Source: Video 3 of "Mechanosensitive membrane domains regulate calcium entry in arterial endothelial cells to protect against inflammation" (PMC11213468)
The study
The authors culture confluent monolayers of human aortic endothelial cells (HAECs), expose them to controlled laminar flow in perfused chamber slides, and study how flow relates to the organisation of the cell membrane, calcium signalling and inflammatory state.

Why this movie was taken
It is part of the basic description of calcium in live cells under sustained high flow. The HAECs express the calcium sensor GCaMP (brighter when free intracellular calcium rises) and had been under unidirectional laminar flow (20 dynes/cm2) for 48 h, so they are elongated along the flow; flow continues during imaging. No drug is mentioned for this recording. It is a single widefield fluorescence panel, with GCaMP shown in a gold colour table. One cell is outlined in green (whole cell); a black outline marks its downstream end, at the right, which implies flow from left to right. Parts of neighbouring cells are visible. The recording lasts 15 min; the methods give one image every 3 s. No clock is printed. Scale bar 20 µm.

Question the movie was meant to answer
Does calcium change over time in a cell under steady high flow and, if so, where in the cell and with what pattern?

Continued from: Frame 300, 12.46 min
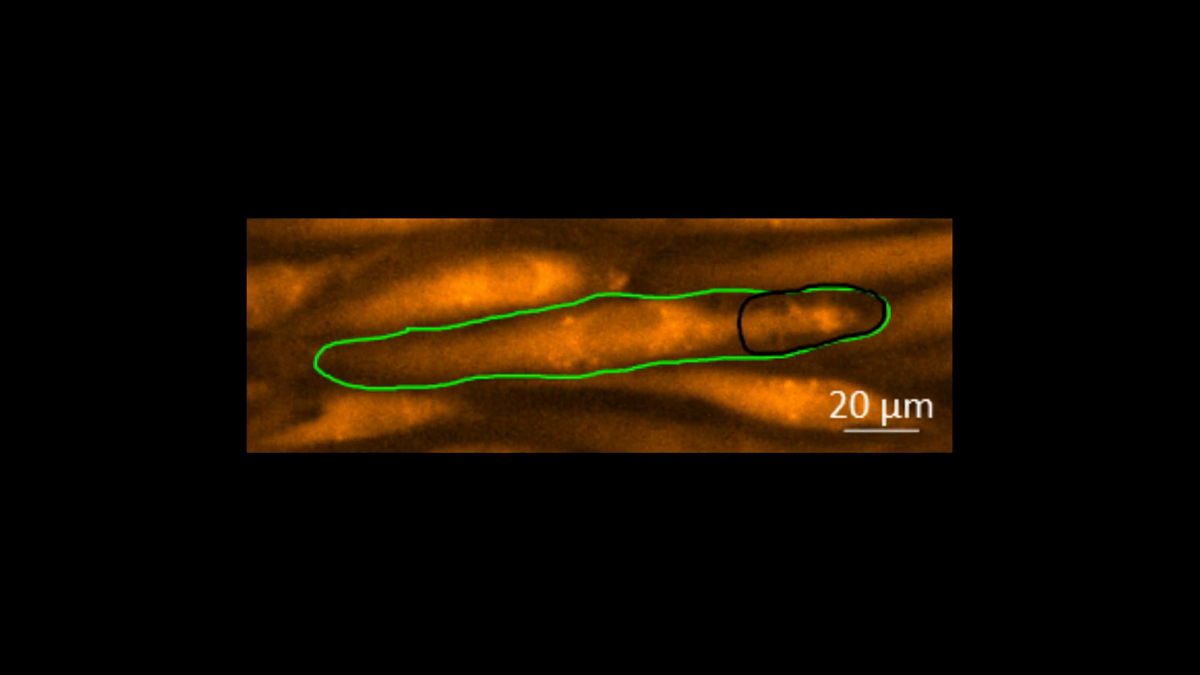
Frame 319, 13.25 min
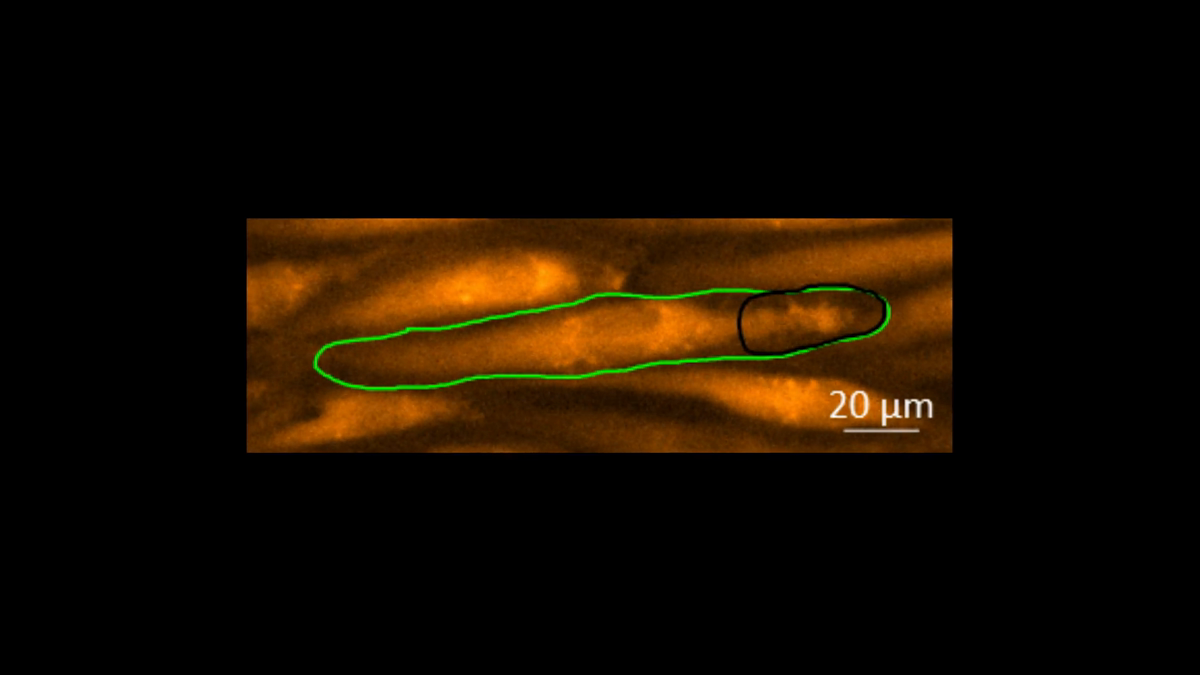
The downstream end fires its strongest burst since 5.00 min, again one minute after the last. The excess left after the 12.00 min burst is gone by 12.50 min, so it was probably residual calcium still being cleared. GCaMP lifts very slightly at 12.75 min, flares at 13.00 min and is back to baseline by 13.25 min. The rise covers about 17 µm at half height, with the patch nearest the tip strongest, tapering cytoplasm beyond it and a weaker shoulder upstream. The mid-cell, upstream end and neighbours do not respond.

Five rises spaced one minute apart now suggest a local oscillator, probably IP3-receptor inactivation and ER refilling under a steady trigger such as channel entry. A full-size response after one minute means the site recovers within that time.

The oscillator cannot have run throughout, however, because the tip was at rest in every sample from 5.50 to 6.50 min. The weak rises at 6.75 and 7.75 min suggest that it may instead have started weakly and gained strength, which would fit a trigger that grew steadier.

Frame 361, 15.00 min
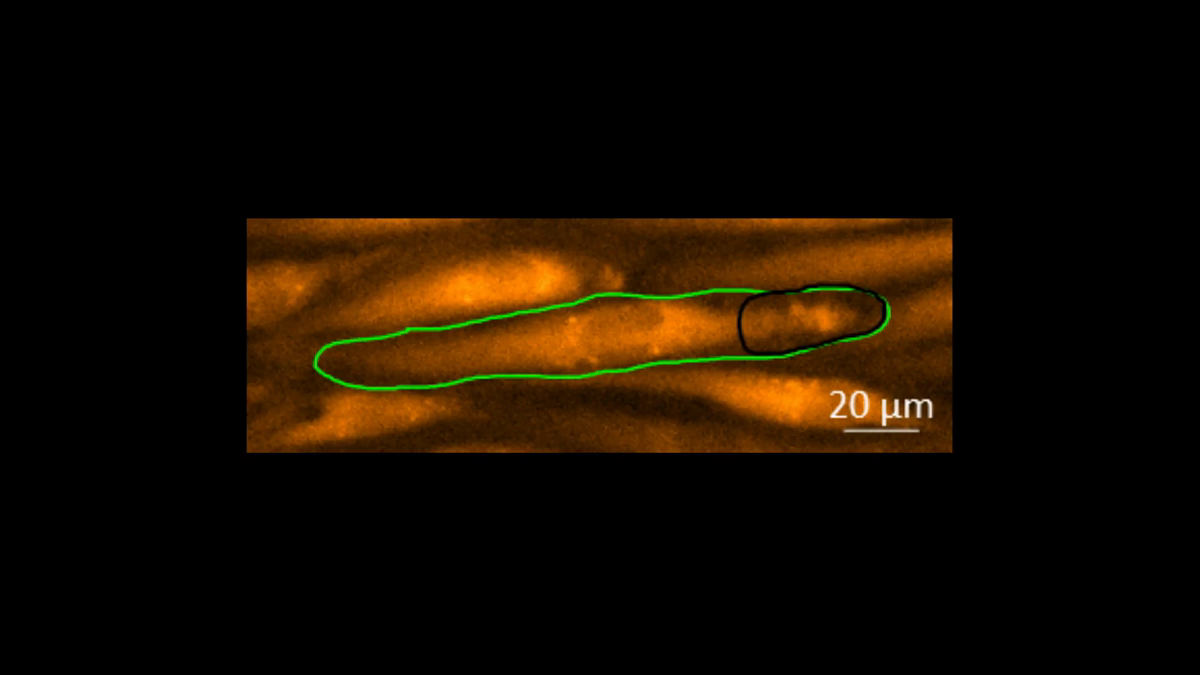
The downstream end produces a weak calcium rise at 13.75 min but no full burst as the recording closes. GCaMP in the patch nearest the tip is at rest at 13.25 and 13.50 min, higher for one sample at 13.75 min, and then uneven, with a smaller lift at 14.25 min. The mid-cell, upstream end and neighbours show no calcium rise.

A one-minute rhythm predicts full bursts near 14.0 and 15.0 min, and neither sample shows one. The rhythm therefore stopped, or weakened to small and slightly early rises; a trigger that fell below the level needed for amplification would explain this. The tip's sensor-filled margin also ends about 3 µm farther upstream than at the start, more than the mid-cell has shifted. The thin edge may have withdrawn or thinned a little, which could alter the signalling site.

Over 15 min of steady flow, this adapted cell kept signalling through repeated local calcium rises at its downstream end, some strong and some weak, without a visible cell-wide wave. Channel entry, perhaps amplified by local IP3 receptors and then cleared by pumps, remains the likely mechanism, though GCaMP alone cannot identify the calcium source. One cell also cannot show how general this polarity is.

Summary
These flow-aligned endothelial cells kept calcium low through most of the cytoplasm, while the outlined cell repeatedly raised it at one downstream site. Clear bursts came at 1.00, 2.25, 5.00, 9.00, 10.00, 11.00, 12.00 and 13.00 min, those at 2.25, 10.00 and 11.00 min being about a third to half as strong as the largest. Weaker rises came at 0.50, 3.25-3.75, 4.75, 6.75, 7.75 and 13.75 min. Bursts filled about 10-19 µm and were back near rest one or two samples later, so within 15-45 s; the 15 s between samples hides their true shape. No wave reached the mid-cell or upstream end, and no full burst was seen from 13.25 to 15.00 min.

A likely mechanism is channel entry at the downstream membrane, perhaps amplified by nearby IP3 receptors, confined by buffers and cleared by SERCA and plasma-membrane pumps. In other endothelial work, shear releases ATP at caveolae and opens P2X4 (PMC6297820), Piezo1 acts upstream of TRPV4 (PMC7948745), and TRPV4 entry can trigger release through IP3 receptors (PMC6692577). Such signals can feed eNOS. GCaMP alone cannot identify the source. The site's return to rest shows that steady flow here sustained intermittent signalling rather than constantly high calcium.

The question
Yes: calcium changes under steady high flow, as brief, repeated, local rises at the downstream end. The clearest evidence is the samples at 1.00, 2.25, 5.00, 9.00, 12.00 and 13.00 min, each against a steady mid-cell and upstream end. The samples at 0.00 and 6.00 min show the site at rest, while 3.50, 6.75 and 7.75 min show weak rises.

The movie answers "does it change" and "where" clearly for this cell, but the temporal pattern only partly. Bursts were uneven early and one minute apart from 9 to 13 min, and events briefer than 15 s could be missed. This movie has no static or low-flow comparison, so it cannot show that flow causes the bursts. In another cell recorded in this study, downstream bursts were absent during half an hour without flow and returned with it, though that cell's signal also dimmed in the static period.

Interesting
1. Five rises from 9.00 to 13.00 min came one minute apart, and two weak rises before them had the same spacing. IP3-receptor recovery or ER refilling may set this pace once triggering is steady. Confidence is low to moderate: the rhythm was absent after 5.00 min and did not continue at 14.00 or 15.00 min. A perfusion rhythm is unlikely, because other cells of this monolayer fired at different times. Image faster, then block IP3 receptors or SERCA.

2. Several bursts were strongest near the tip, with a weaker shoulder upstream. This suggests a source near the far downstream membrane and limited spread inward. Confidence in the site is high, in the source low. Use fast imaging with membrane-tethered and ER calcium sensors, remove external calcium, block TRPV4, P2X4 or Piezo1 in turn, then reverse flow to see whether the site moves.

3. Adjacent neighbours stayed silent during bursts, while another cell at the lower edge fired at 8.50 min. The wider recording of this monolayer places that flare at the cell's downstream end, and most of some two dozen other bright flares there also lie at downstream ends, at scattered times. Cells probably fire independently, with calcium too local to pass through gap junctions. Confidence is moderate to high for the polarity and the silence, low for the role of gap junctions. Compare burst timing with and without gap-junction block.

